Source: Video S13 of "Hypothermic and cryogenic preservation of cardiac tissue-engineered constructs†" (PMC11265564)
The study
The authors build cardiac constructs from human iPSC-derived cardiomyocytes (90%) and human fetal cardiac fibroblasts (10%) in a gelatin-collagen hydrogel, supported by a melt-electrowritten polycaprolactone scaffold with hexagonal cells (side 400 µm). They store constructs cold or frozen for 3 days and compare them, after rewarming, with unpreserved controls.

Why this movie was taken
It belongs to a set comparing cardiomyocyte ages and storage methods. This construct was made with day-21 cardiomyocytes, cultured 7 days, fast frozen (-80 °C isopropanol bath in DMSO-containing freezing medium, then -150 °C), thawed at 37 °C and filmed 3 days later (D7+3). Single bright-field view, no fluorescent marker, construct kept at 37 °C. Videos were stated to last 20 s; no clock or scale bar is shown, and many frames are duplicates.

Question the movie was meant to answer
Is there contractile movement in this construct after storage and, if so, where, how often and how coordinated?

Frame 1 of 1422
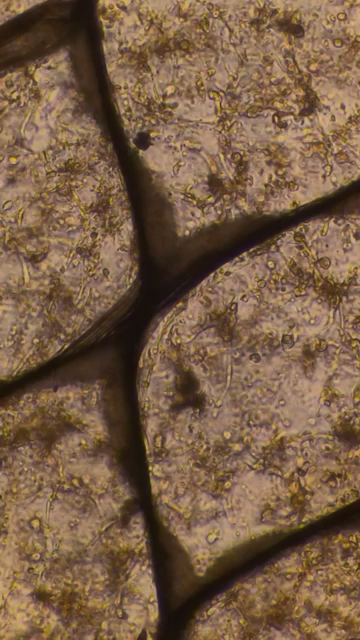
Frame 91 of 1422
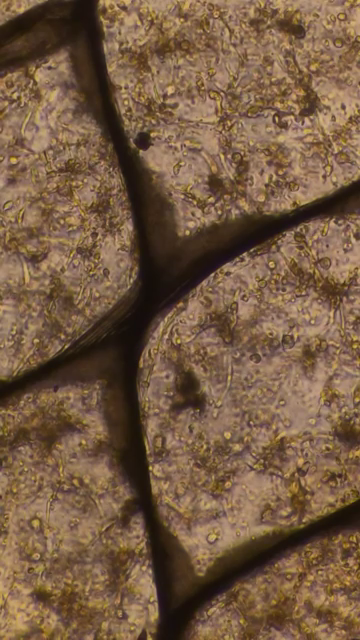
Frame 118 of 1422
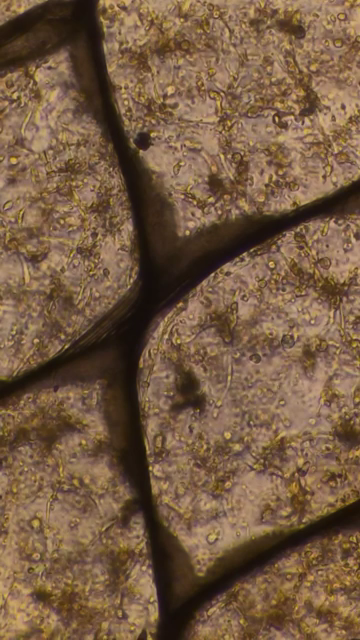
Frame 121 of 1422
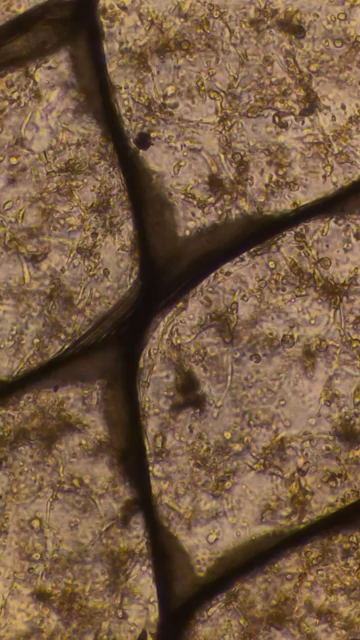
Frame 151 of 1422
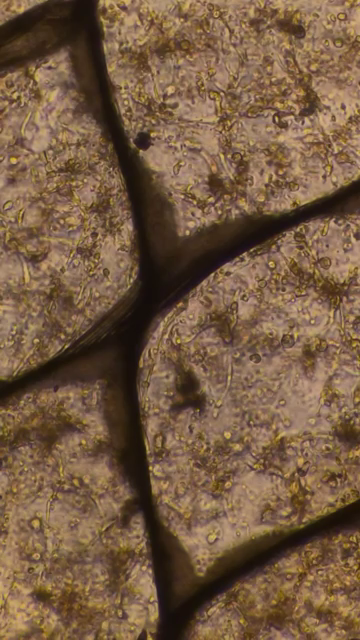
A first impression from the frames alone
Many local pacemakers persist in one gel, and nearby groups do not entrain one another. At least ten groups keep separate rhythms, with periods of about 1.0 to 4.9 s if the movie lasts 20 s. The hooked cell and the club-ended process, only some 50 µm apart, repeat about every 2.9 s and 4.8 s. Coupled cardiomyocytes normally follow the fastest member, so excitation is failing to pass over short distances even though each side can excite and contract. The construct has kept contractility and lost, or never had, conduction. Dead cells between groups, non-conducting fibroblasts, weak gap junctions or simple lack of contact would all look alike here.

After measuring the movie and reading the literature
Thawed heart-cell patches beat out of step
In this frozen-and-thawed heart patch about ten groups of cells each keep their own steady beat, two of them only about 50 µm apart, as its authors already report in words; one unfrozen control movie also holds many out-of-step groups, but unlike the frozen one most of its field also moves to a shared beat.

Untested first: nobody paced, stained or voltage-imaged this field, there is no pre-freeze movie of this construct, and each arm here is one construct. The test that could be run against the freezing link partly failed it: the unfrozen control has more independent groups than the frozen movie.

What is seen. After removing sub-pixel drift, small patches of the thawed construct contract repeatedly and cleanly. A strict rule gives ten groups in one 0.39 mm2 field; other rules give 8 or more. Hand-picked groups have periods from 91 to 339 file frames, steady to 1-5%, or about 1.3-4.8 s if the file lasts 20 s. The hooked cell (206 frames, 6 beats) and the club-ended process (339 frames, 3 beats) lie about 47 µm apart in projection and keep no phase relation. None of about 60 comparisons between separate groups shows locking beyond chance, but with 3-13 beats weak coupling would be missed.

What is inferred. Failure of electrical conduction fits the paper's statement that calcium did not propagate between clusters after fast freezing. The premise that coupled cells follow the fastest is not general: joined clusters can slow down, and isolated human cells beat at 0.44-7.2 s. These rates are ordinary for uncoupled cells.

The controls. The same strict rule finds 22 groups in unfrozen d21 S11 and 17 in cold-stored S12. Several drift freely against the common beat. What differs is that beat. In an equal-length, equal-window test the largest shared frequency covers 10% of blocks in the frozen movie, 71% in S11 and 70% in S12. This replaces my earlier, biased count. Part of the shared motion may be gel pulled by one strong group. One S11 group is locked 2:1 and one patch 3:2, so the method can detect locking. The paper says d21 constructs beat as a whole before storage; I could not see this in S7, perhaps a detection limit.

The source. The authors already describe patchy, unsynchronised clusters after freezing and often cohesive controls. Their figures plot beat rate per construct, viability and calcium; Fig. S4 shows dead cells among living ones in fast-frozen d21 constructs. They do not count rhythms or mention independent groups in S11.

Verdict: real and already published in words. Surviving islands without effective bridges is the best description; lost bridging cells, lost junctions and never-formed contacts remain unseparated.

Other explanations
1. Artefact (drift, keyframes): <2%. Different local periods coexist in one file, none at keyframe spacing.
2. Incomplete coupling present before freezing (sparse cells in gel): about 60% as a contributor, not exclusive of the main reading. For: 22 groups in unfrozen S11, several with ratios 1.62-2.73 and R<0.25 to the common beat. Against: the paper says d21 constructs beat as a whole before storage. My detector did not find that in S7 (1 strict group; otherwise compression peaks at 30 frames), so that baseline is unverified either way.
3. Freezing-specific gap-junction loss between living neighbours: about 15%; no connexin data. Dead cells (Fig. S4) and fewer troponin-positive cells (Fig. 5A) make loss of bridging cells simpler.
4. Fixed-ratio conduction block in this movie: about 5%; none found. The method can see locking: in S11 one group follows the common beat 2:1 (ratio 2.002, R=1.00, n=15 beats) and one patch 3:2 (1.498, doubled-phase R=0.94, n=21).
5. The hooked and club cells lie at different depths, so farther apart than 47 µm: about 30%; bright field cannot tell.

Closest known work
PMC11265564 (opened): same movie, same conclusion in words. Left over: per-group periods, the 47 µm pair, locking tests, and the independent groups inside the control movie.
PMC8178324 (opened, passages): nearest outside paper. Isolated hES cardiomyocytes beat at 0.44-7.2 s, so 1.3-5.7 s is ordinary; joined clusters adopt a slower beat, contradicting the rule that coupled cells follow the fastest. No freezing, no gel.
PMC3123623 (opened, abstract): fibroblast-linked cardiomyocyte networks conduct slowly and lose and regain synchrony. No freezing.
PMC12800097 (opened, passages): frozen hiPSC cardiomyocyte aggregates contract and can be paced after thaw; no count of rhythms in the passages read.

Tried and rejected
Earlier count of 185 periodic blocks of 1189: withdrawn, the window was narrower than the frequency resolution for slow beats; the equal test gives 602 periodic of 1590 in S13, 1339 in S11, 1353 in S12. Possible 3:1 locking of the 273 and 91 groups (R=0.90, n=4): surrogates reach it, p=0.62. The 158 and 161 groups (R=0.93): near-equal periods, p=0.4-0.5. Loose clustering mixes distant blocks. Whole-field beat in S7 not found, though after two-fold downsampling and possibly below detection. Strict grouping chains some neighbours, so 10 is not an exact number. Videos S1-S4 and calcium S14-S16 could not be opened (limit of 5).

